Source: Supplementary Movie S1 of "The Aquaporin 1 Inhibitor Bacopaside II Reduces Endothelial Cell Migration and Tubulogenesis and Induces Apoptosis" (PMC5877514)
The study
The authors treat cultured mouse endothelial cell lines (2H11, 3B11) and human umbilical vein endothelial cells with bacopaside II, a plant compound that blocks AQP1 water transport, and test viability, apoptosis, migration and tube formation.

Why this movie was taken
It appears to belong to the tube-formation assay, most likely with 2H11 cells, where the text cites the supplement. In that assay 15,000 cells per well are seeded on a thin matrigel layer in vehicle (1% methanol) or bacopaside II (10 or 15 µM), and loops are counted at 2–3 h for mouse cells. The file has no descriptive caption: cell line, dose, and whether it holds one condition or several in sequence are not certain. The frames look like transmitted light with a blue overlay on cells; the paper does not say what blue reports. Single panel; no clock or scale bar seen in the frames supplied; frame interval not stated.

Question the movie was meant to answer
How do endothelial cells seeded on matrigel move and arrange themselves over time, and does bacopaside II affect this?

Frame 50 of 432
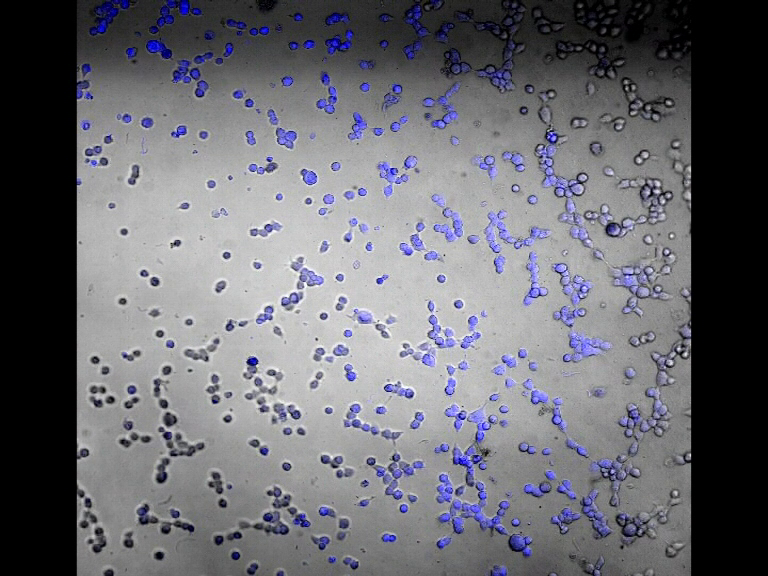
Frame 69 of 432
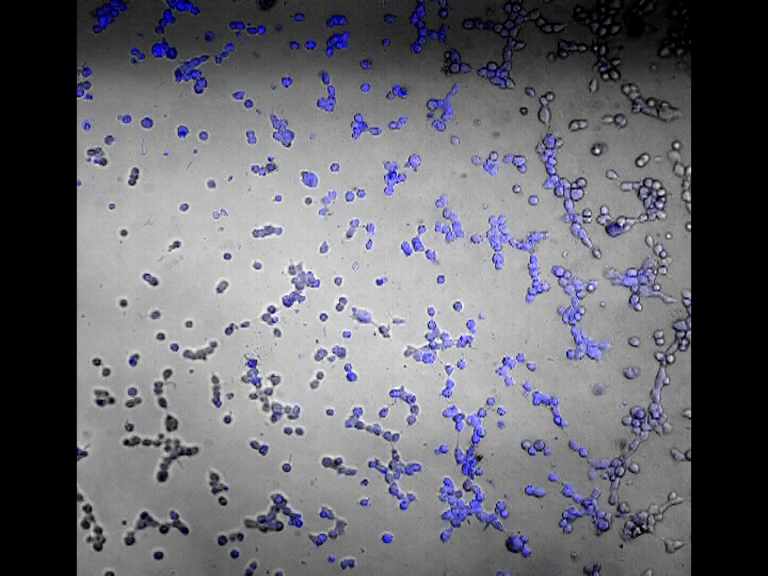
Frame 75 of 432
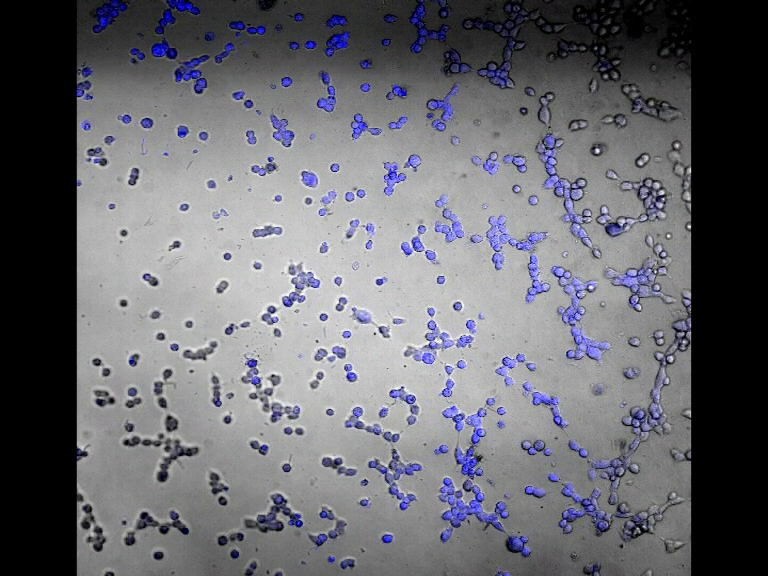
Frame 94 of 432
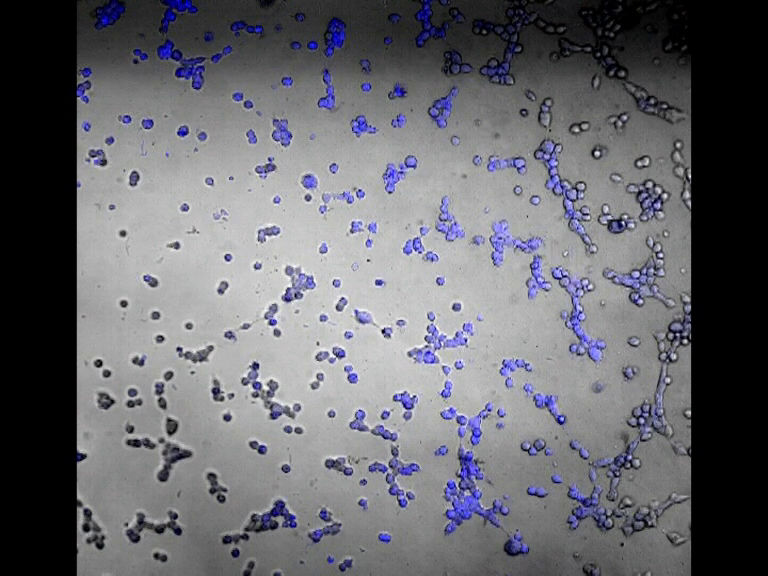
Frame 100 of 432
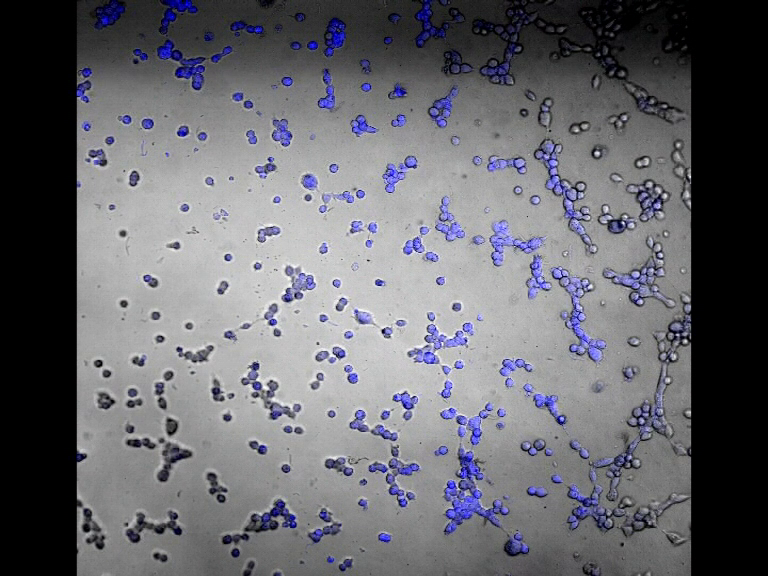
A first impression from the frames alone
One rough, dark cell appears to shed a cloud of fine particles and shrink as its chain compacts. At the start this body is larger, darker and rougher-edged than its neighbours and carries the strongest overlay nearby. Around frame 62 fine dots appear beside it. By frame 69 they form a spray above it, and by frame 87 they have spread toward the next cord. Most are gone by frame 94, and what remains is a smaller dark body. The chain below tightens over the following exposures. The event may be lysis or apoptotic fragmentation, with neighbours closing around a dying cell. Debris washing off a dirty cell is the main alternative.

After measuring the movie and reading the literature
One rough dark body sheds specks and shrinks
In one spot of a probably drug-treated endothelial culture, one dark, rough body, perhaps a dying or dead cell, loses about a third of its area while a short-lived cloud of fine specks drifts away from it, but its neighbours do not change their pace of clustering.

What cannot be tested comes first. The movie has no death marker, no vehicle partner and no repeat. Whether the body died, how, and whether the drug mattered remain open. The part that could be tested, neighbours closing in response, came out against the claim.

At the end of a chain of endothelial cells sits one dark, rough, two-lobed body, unlike its smooth neighbours from the first exposure. Each exposure fills six or seven frames, so the event spans only a handful of real images.

The first reader saw it correctly, with one timing change: spines are present by frames 56-68, and the first clear cloud is the exposure ending at frame 75. Dots above the body go from 1 to 8, 15 and 14, then back to 2 by frame 106. This is the largest transient rise among 399 windows in the left and centre of the field, though the margin is small. The dark core falls from 73 to 46 pixels. Of 48 dark cores followed through the same exposures, it alone lost at least 30% and stayed small; 40 others could not be followed.

That much is seen. What was shed is inferred. A dying or dead cell, or a clump of dead cells, breaking up fits the spines, fragments and lasting remnant, and matches a known process. Several measurements weaken this. The body was rough from the start. Fifteen of nineteen dots lie on one side, and dot counts around nearby cord cells rise equally, so counts alone do not name the source. Threads and a net of debris drift elsewhere in the field. Washing off of dirt is therefore a serious rival, and drift of the medium is enough to explain the direction. The attempted mass balance is too noisy, and the fading blue overlay is shared by nearby cells.

The chain was tightening before the cloud and kept nearly the same pace; other chains tighten too.

Figure 6B at 10 uM matches this field by eye at about frames 137-150, captioned 3B11. It shows the remnant but not the cloud, and the passages read do not mention it. Flow cytometry gives 5% apoptotic 3B11 cells at 10 uM and 4% in vehicle, so one dying cell needs no drug effect. Bacopasides are already known to cause shrinkage, blebbing or membrane damage in other settings.

This is a real, single and probably ordinary event. Annexin V, propidium iodide and a caspase reporter, in vehicle and drug, would decide it.

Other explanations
1. Dirt, precipitate or a non-cellular aggregate on or near a cell loosens and washes off (about 30%). For: rough and two-lobed from the start; a gritty clump joins another cell nearby; loose threads and a net drift through the field; the cloud is one-sided. Against: it comes off over several exposures, with spines first, and the core itself shrinks and stays small.

2. Debris arriving from elsewhere and passing the body (about 6%). For: drifting debris is common and a few dots were in the corridor before f62. Against: the median dot distance starts small and grows, and the area loss coincides.

3. Micro-organisms (about 3%). For: small, some elongated specks. Against: the cloud disperses and total dots fall; focus also changes, so not excluded.

4. Artefact of compression, focus or drift (about 1%). Against: fixed features stay put and only 1 of 48 cores shrank lastingly.

Blue overlay fell in the body (B-R 87 at f62 to 22 at f106) but also in 14 nearby cells (median 19 to 8.9), and the paper does not say what blue is; it decides nothing.

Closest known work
Nearest: PMC4490561 (passages opened). Apoptotic monocytes make beaded protrusions that break into 1-4 um apoptotic bodies; it also names endothelial cells as able to make apoptotic bodies. Same: protrusions, then small fragments. Differs: monocytes, annexin V shown, no matrigel or bacopaside. What is left as new is only the setting: one body in an endothelial chain on matrigel, with death unproven.

PMC6070819 (passages opened): bacopaside II at 30 uM gives shrinkage and blebbing without lysis in colon cancer cells by 24 h. Differs in cell, dose and time.

PMC8148107 (passages opened): combined bacopasides I and II cause loss of membrane integrity in 2H-11 and HUVEC. Differs: two drugs, PI counts, no single-cell shedding in the passages read.

PMC12401683 (search abstract only, not opened): apoptotic disassembly versus lysis.

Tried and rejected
Chain contraction triggered by the burst: no step. At f118 the focal chain was at 0.84 of its f62 spread (12 others 0.73-1.02, median 0.88). It ended among the three most compact at f225 (0.59), a slow trend that began before the burst.

Second shedding body: none of 48 tracked cores; 40 of 88 dark cores could not be followed to f106, so this is not a census. Five other dark or large cells viewed by eye showed no similar cloud.

Other dot bursts: the first whole-field scan listed mainly cell-rich windows at x of 500 and above and missed the focal event. A scan of the left and centre with a local baseline ranked the focal event first, narrowly. Six lower-ranked peaks, viewed, showed drifting threads, a net, clumps or cell edges, and no spray from a shrinking body.

Dot bursts around individual cores: the focal body ranked second (+15), behind a cord cell (+15.5) and close to two others (+14, +13). All lie around the same cloud, so dot counts alone cannot name the source.

Mass balance: too noisy. Blue loss as leakage: confounded. Flow map from pattern shifts: weak peaks.

